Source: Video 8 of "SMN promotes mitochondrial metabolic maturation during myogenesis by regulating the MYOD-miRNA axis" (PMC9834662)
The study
The authors study SMN in muscle differentiation using human iPSCs, mouse C2C12 cells and muscle stem cells from neonatal Δ7-SMA model mice. They also test the effect of adding the microRNAs miR-1 and miR-206 to the mouse stem cells.

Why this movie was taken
It is the wild-type reference for comparison with Δ7-SMA myotubes with or without the microRNAs. Muscle stem cells from the gastrocnemius were differentiated into myotubes in culture and filmed under square-wave electrical stimulation (25 V) with a cell motion imaging system (Sony SI8000). Single panel, labelled ROI 0: the greyscale transmitted-light image, overlaid with the software's colour map of motion. No fluorescent marker is described. The colour key is not given; warm colours (red, yellow) presumably mean faster motion and blue or purple slower. The first frame shows no colour overlay. 61 frames; frame interval and scale are not stated.

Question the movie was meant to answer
Do wild-type myotubes move under electrical stimulation, and where, when and how strongly?

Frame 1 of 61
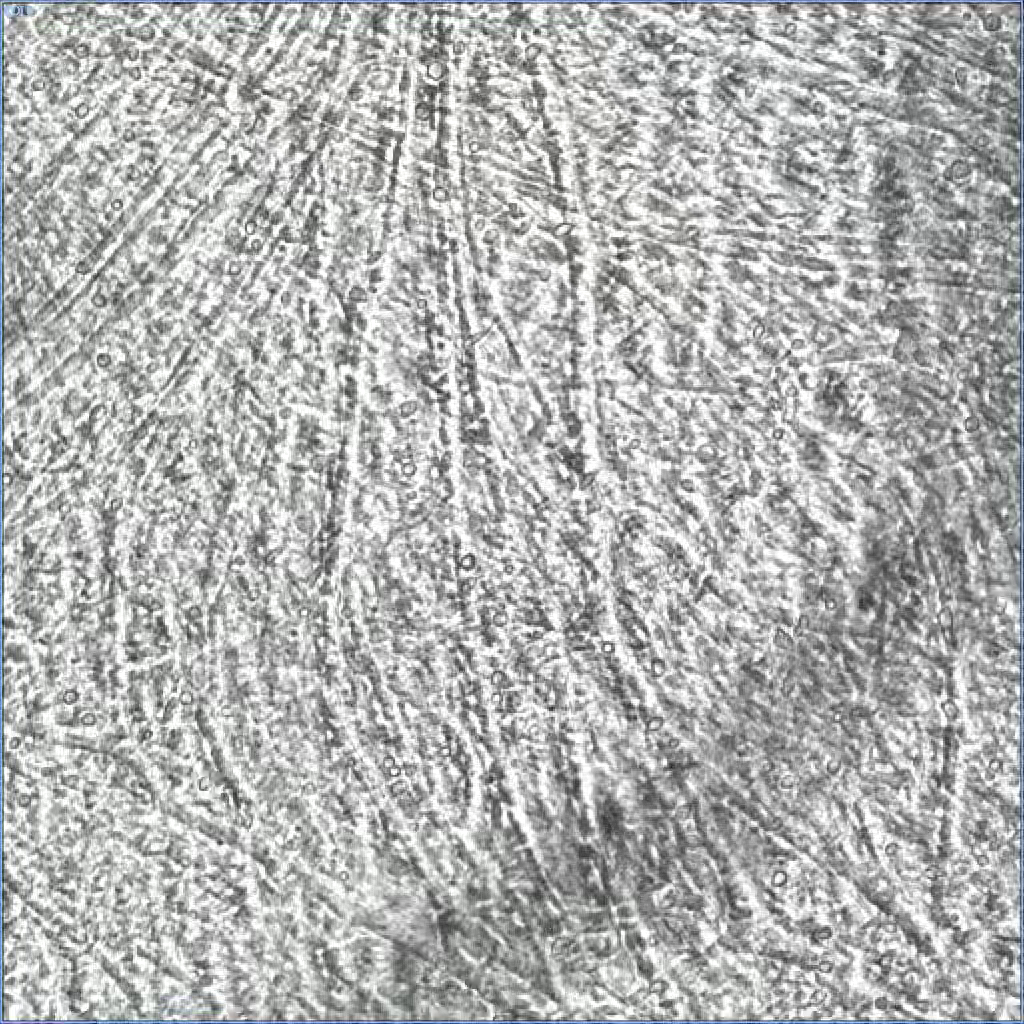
Wild-type muscle stem cells have exited the cell cycle and fused here into myotubes, long multinucleate cells that run in parallel tracts, fan out from one convergence zone and bend together across a dense cell layer. Neighbours probably align one another as they elongate, so each tract should pull along a shared axis. The finer granular texture between them probably includes unfused myoblasts and other mononucleated cells, and the small round bodies may be debris or detached cells; transmitted light cannot identify either, nor resolve sarcomeres or nuclei here.

In mature enough myotubes, a field pulse depolarises the membrane, voltage-sensing Cav1.1 channels open ryanodine receptors, and calcium released from the sarcoplasmic reticulum binds troponin, letting myosin pull on actin. SERCA pumps then take the calcium back and the cell relaxes. The stimulation therefore tests the whole chain from excitable membrane to assembled sarcomeres, the machinery that SMN deficiency might impair, and these cells set the normal reference.

No motion is mapped anywhere yet, and the myotubes look extended and intact, which fits a resting culture. A single frame cannot prove rest, however, since the software needs successive images to measure movement.

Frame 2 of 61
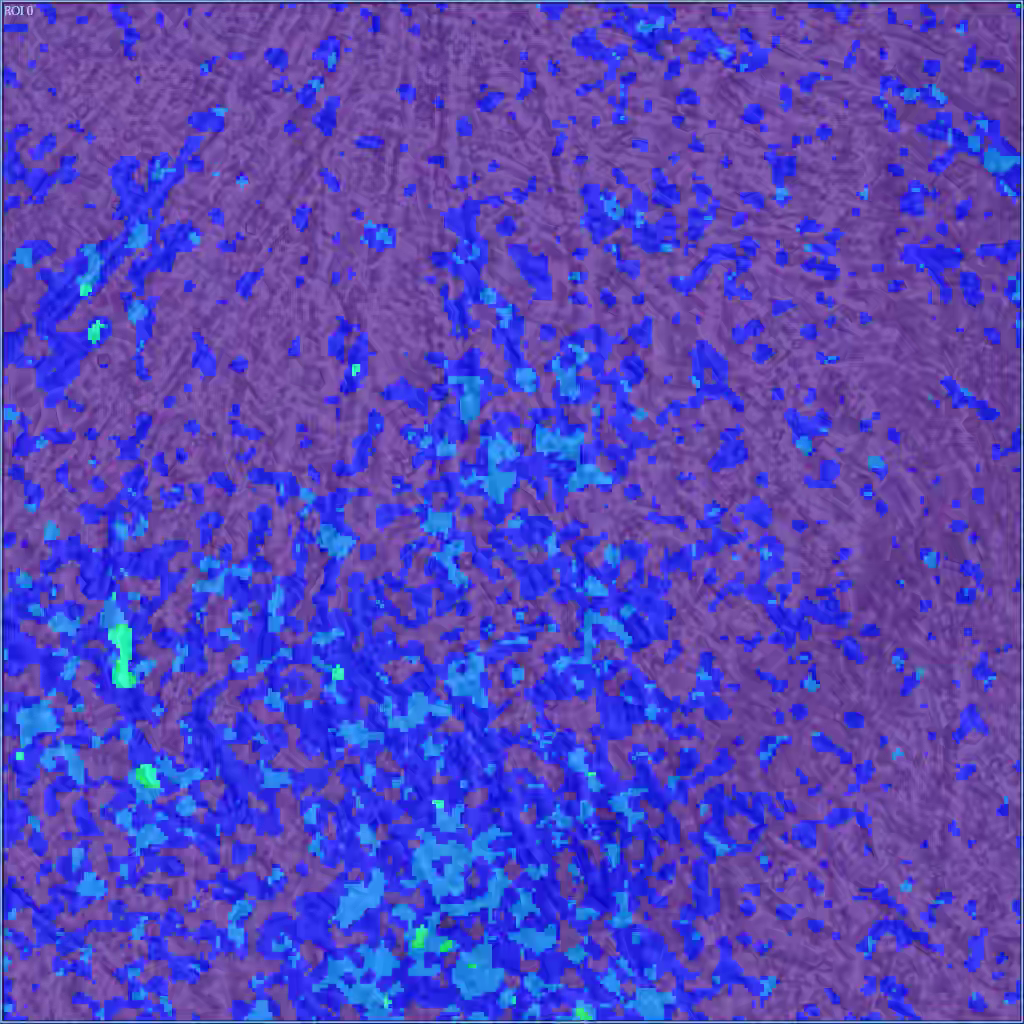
The culture seems to be near mechanical rest, with weak, patchy motion and no coordinated twitch. The first motion map puts most of the layer in the slowest class, including the convergence zone and much of the dense layer on its far side. Slow movement gathers where the central tracts bend and run away from that zone, and along one fanned-out tract.

A few small spots move somewhat faster. The largest is elongated along the axis of a single myotube, as expected if that cell is shortening or sliding by itself. A field pulse that recruited most myotubes should produce broader, faster motion along the tracts, so this is probably baseline. It could come from spontaneous calcium release in a few cells, slow relaxation, or passive tugging through adhesions.

Tracking noise could create many of the isolated specks, though the regional clustering argues against noise alone. With no stimulus marker, none of this can yet be tied to a pulse.

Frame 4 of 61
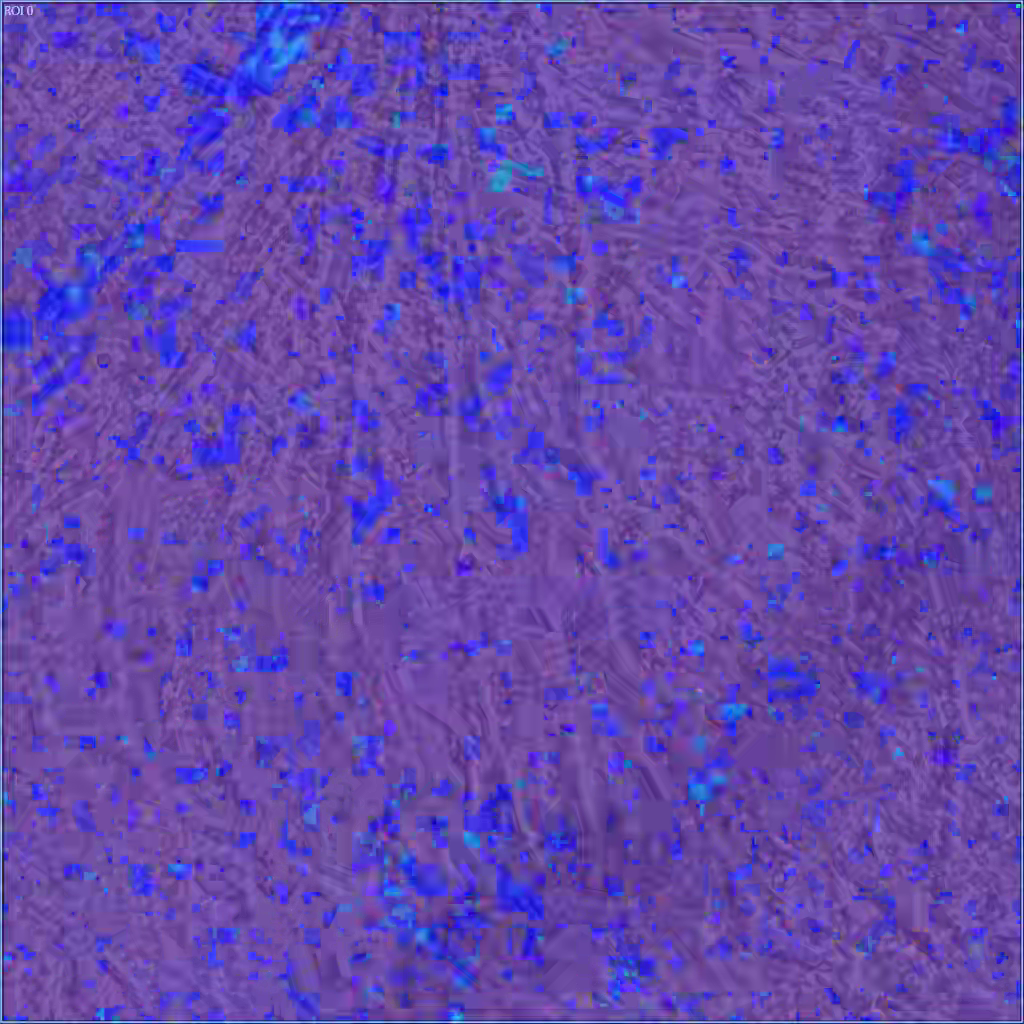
The culture settles further toward mechanical rest, and still no coordinated twitch appears. Slow motion among the central tracts thins over successive frames to small remnants, and the single myotube that moved along its own axis slows and then drops into the slowest class. This stepwise fading fits passive settling or the tail of an earlier relaxation, in which SERCA would be returning calcium to the store and the stretched cells and their adhesions recoil. Compression blurs the map here, so some of the apparent loss of slow motion may not be real.

The fanned-out tract is an exception: it keeps moving slowly, with the strongest patch now in a different stretch of it. Because this motion recurs along the tract's axis, a few of its myotubes are probably shortening, relaxing or being tugged by neighbours, rather than producing only tracking noise. Such local activity could be spontaneous; a field pulse that recruited most cells should engage many tracts at once.

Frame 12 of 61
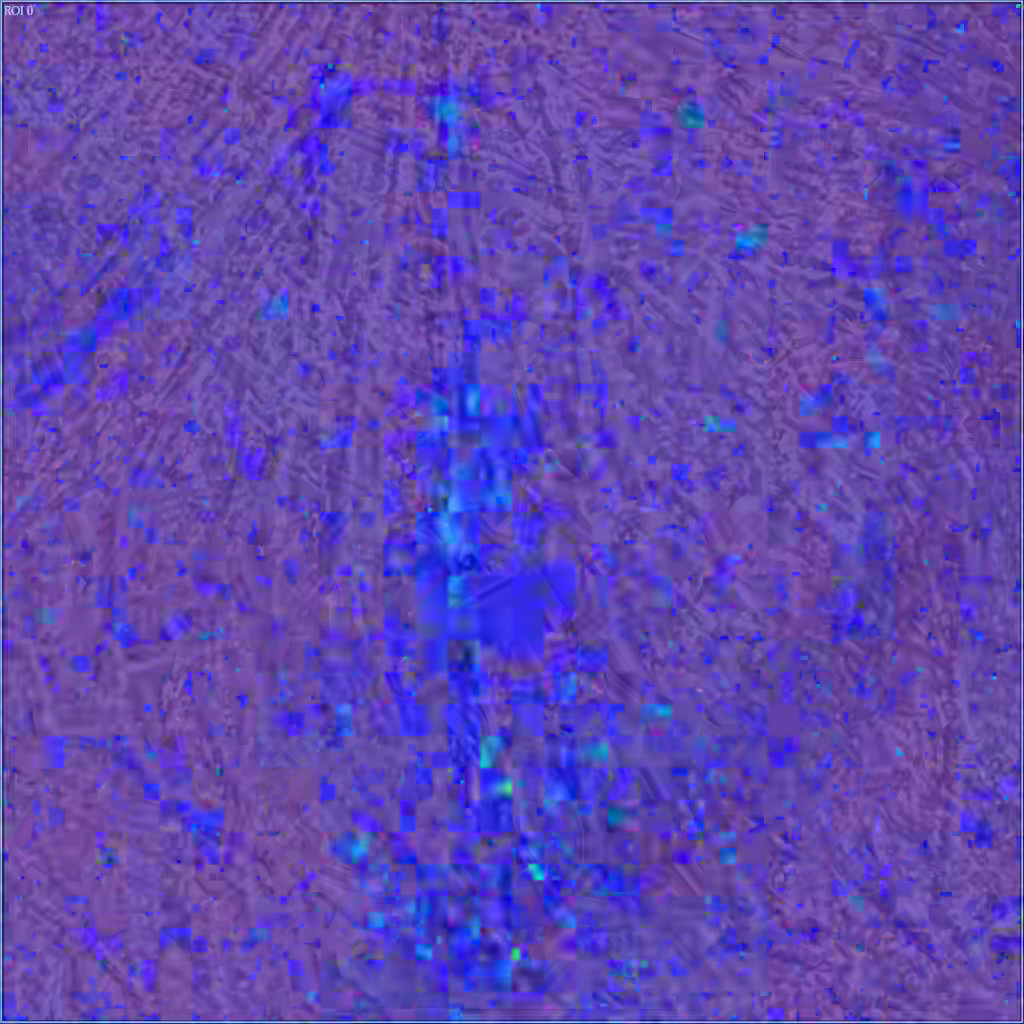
The myotubes produce their first clear burst of activity, then a second, slower one in a different group of cells. After near-rest, several separated tracts speed up together around frame 8. The fanned-out tract moves fastest, with narrow strands in the central tracts joining it, and by frame 9 most of this motion has faded to slow remnants. Such brief, axis-aligned motion in distant cells fits a twitch to a shared field pulse, although coincident spontaneous firing remains possible without a stimulus marker. The fanned-out tract's earlier slow motion now looks more like contractile cells than noise.

By frame 12 a long central tract is moving, mostly slowly, while the fanned-out tract is only weakly active. These central cells may be contracting on their own, responding to another pulse, or recoiling; a speed map cannot separate shortening from relaxation. Most of the layer stays slow, so recruitment is partial, probably because myotubes differ in excitability, sarcomere maturity or orientation to the field. The broad blocky patch beside the tract is partly compression.

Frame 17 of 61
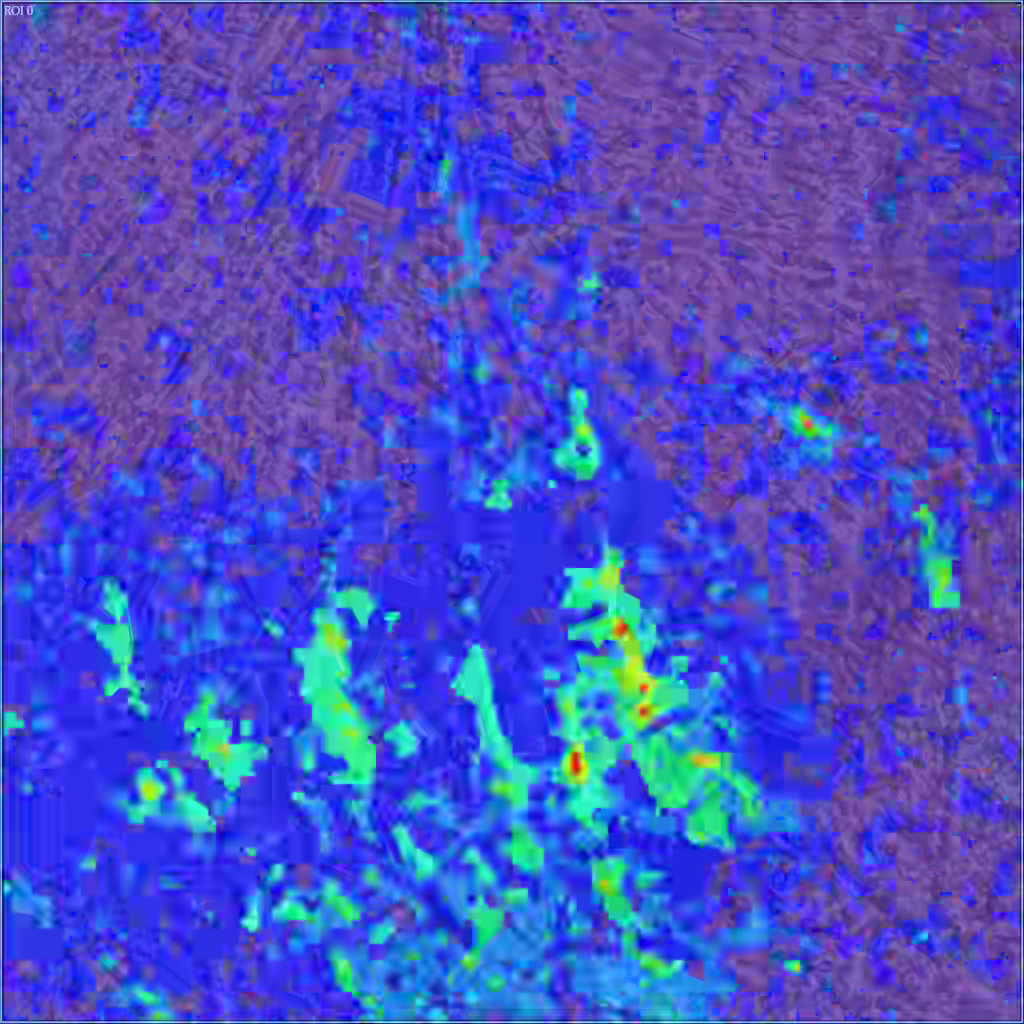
The wild-type myotubes now give their broadest, fastest response so far, and it fits synchronous recruitment by a field pulse. The central tracts and neighbouring cells move at moderate speed around frame 13, fall back to near rest by frames 15-16, then speed up abruptly by frame 17. Many separated, axis-aligned strands start within one frame step with no visible travelling wave, which favours a shared trigger over cell-to-cell spread. Nearly all the sites that reached moderate speed in frame 13 do so again, so the same myotubes, probably those with more mature sarcomeres and calcium release, are re-engaged after resting. Slower motion around them is probably neighbours being dragged through adhesions, exaggerated by compression blocks.

The fanned-out tract of frame 8 joins little, but a neighbouring strand on its inner side fires almost alone at frame 15, fast along its own axis. One strand moving while the layer rests suggests spontaneous calcium release in that cell, although a delayed response is possible. The central tract that moved at frame 12 is already slowing as its neighbours speed up at frame 13, so it may have led that episode or fired separately.

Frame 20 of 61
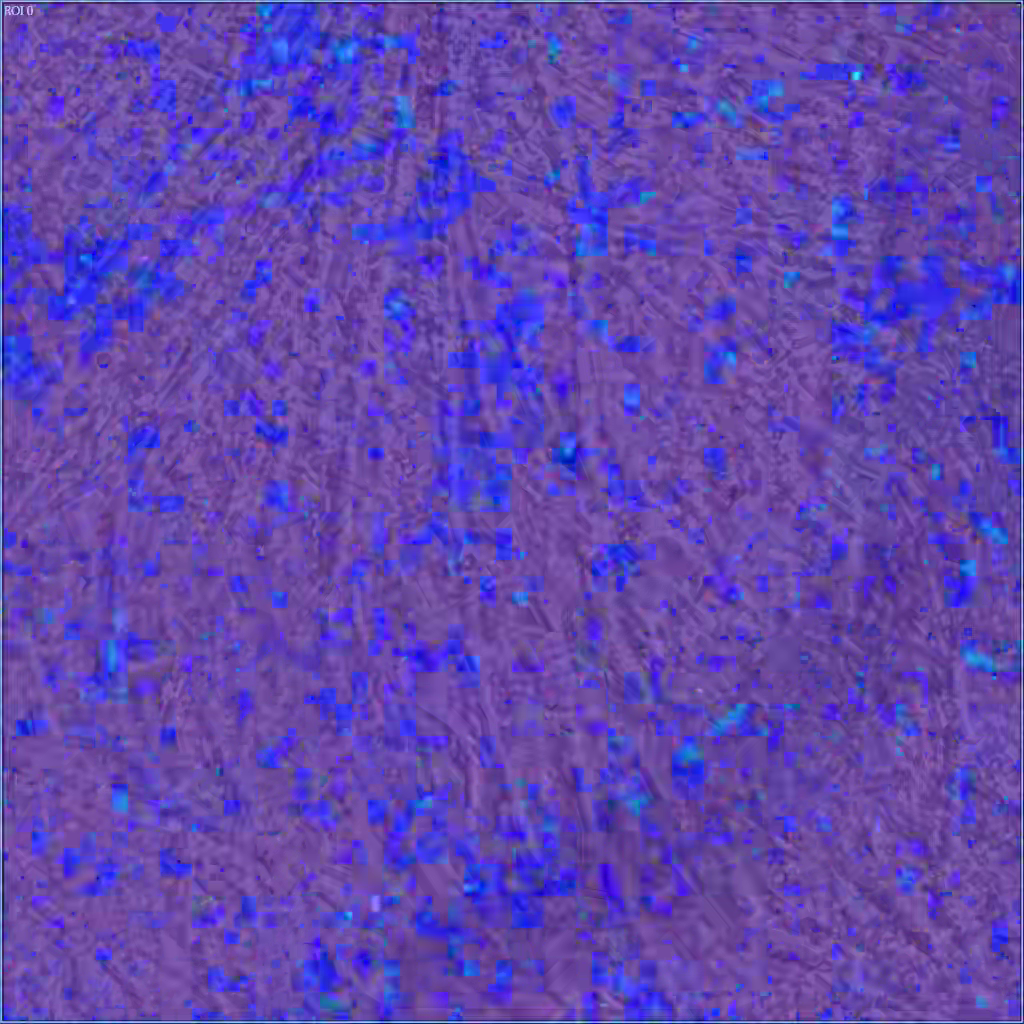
The myotubes complete the response and return to near rest within three frame steps, as expected of a twitch rather than a sustained, fused contraction. At frame 18 most central tracts have almost stopped, but one central tract and two small outlying strands are still moving at moderate speed, so cells that were active together do not finish together. Those cells probably have slower or more prolonged calcium release, or have already begun to relax.

At frame 19 slow motion spreads again through many of the central tracts that were fast at frame 17, then it largely disappears. A fast phase, a near pause and a weaker second phase would fit shortening, a turning point at peak shortening, and slower re-lengthening as SERCA clears calcium and stretched adhesions recoil. Without direction of movement this remains an inference, and a weak second activation or uneven compression could look similar. The scattered slow patches at frame 20 resemble the earlier baseline.

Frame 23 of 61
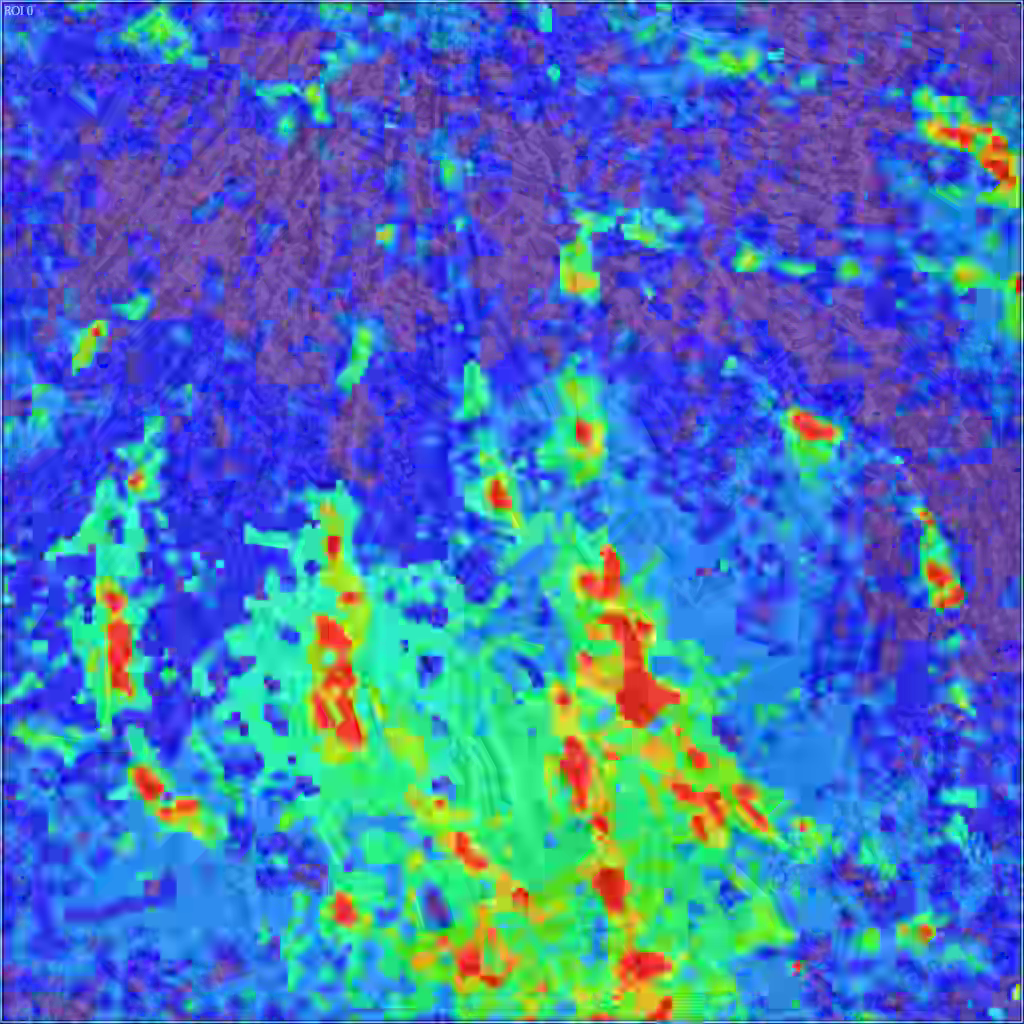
The wild-type myotubes finish relaxing, then fire together in a response broader and faster than frame 17. Slow motion keeps thinning until frame 22, the quietest state of this interval, so frame 20 was probably still the tail of relaxation rather than baseline. By frame 23 narrow strands in the central tracts, and separate strands on both flanks, all move fast, having started within one frame step. Near-simultaneous onset in cells so far apart again favours a field pulse opening calcium release in each cell, and the gaps between the main bursts (frames 8, 13, 17, 23) are roughly regular, as pacing would predict.

The fast cores are probably the myotubes generating force; the wide, moderately moving sheet between them is probably mostly neighbours pulled through adhesions. Speed varies along single strands, perhaps because anchored segments move less. Cells radiating near the convergence zone stay slow, so they may be less contractile, more firmly anchored or poorly aligned with the field.

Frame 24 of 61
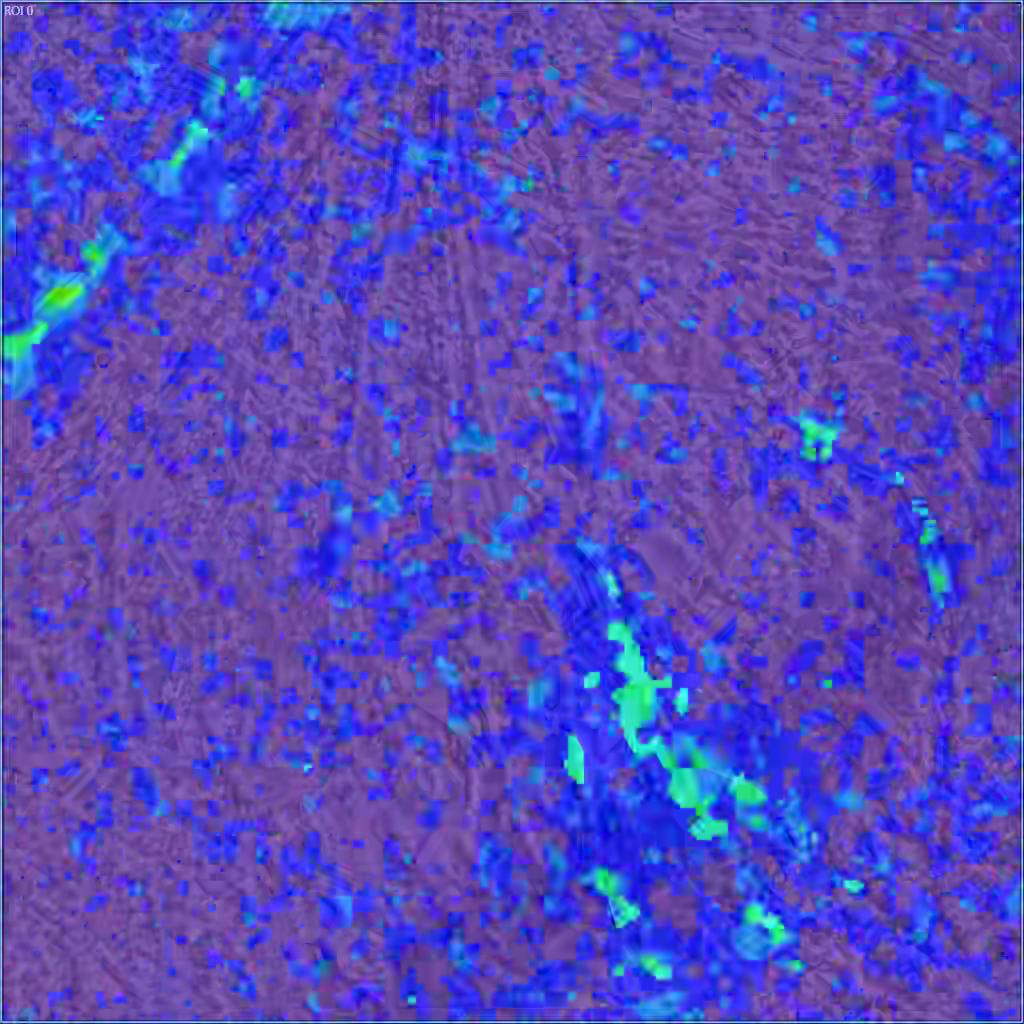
The myotubes stop moving almost as abruptly as they started, so the fast phase of this twitch lasts about one frame step. The broad sheet between the fast strands drops to the slowest class together with most of them, which supports my reading that it was mostly neighbours dragged by force-generating myotubes. As at frame 18, this stillness could be peak shortening, before SERCA-driven relaxation, or completed relaxation; a renewed slow phase in the same cells would favour the first.

One central tract and two strands on its flank keep moving at moderate speed where they were fast at frame 23, much like the stragglers at frame 18. These cells probably have slower contraction kinetics or have already begun to re-lengthen.

The outer fanned-out tract, which led at frame 8 and was mostly slow at frame 23, now moves along its axis while the others rest. That timing suggests spontaneous firing or a delayed response more than the shared trigger.

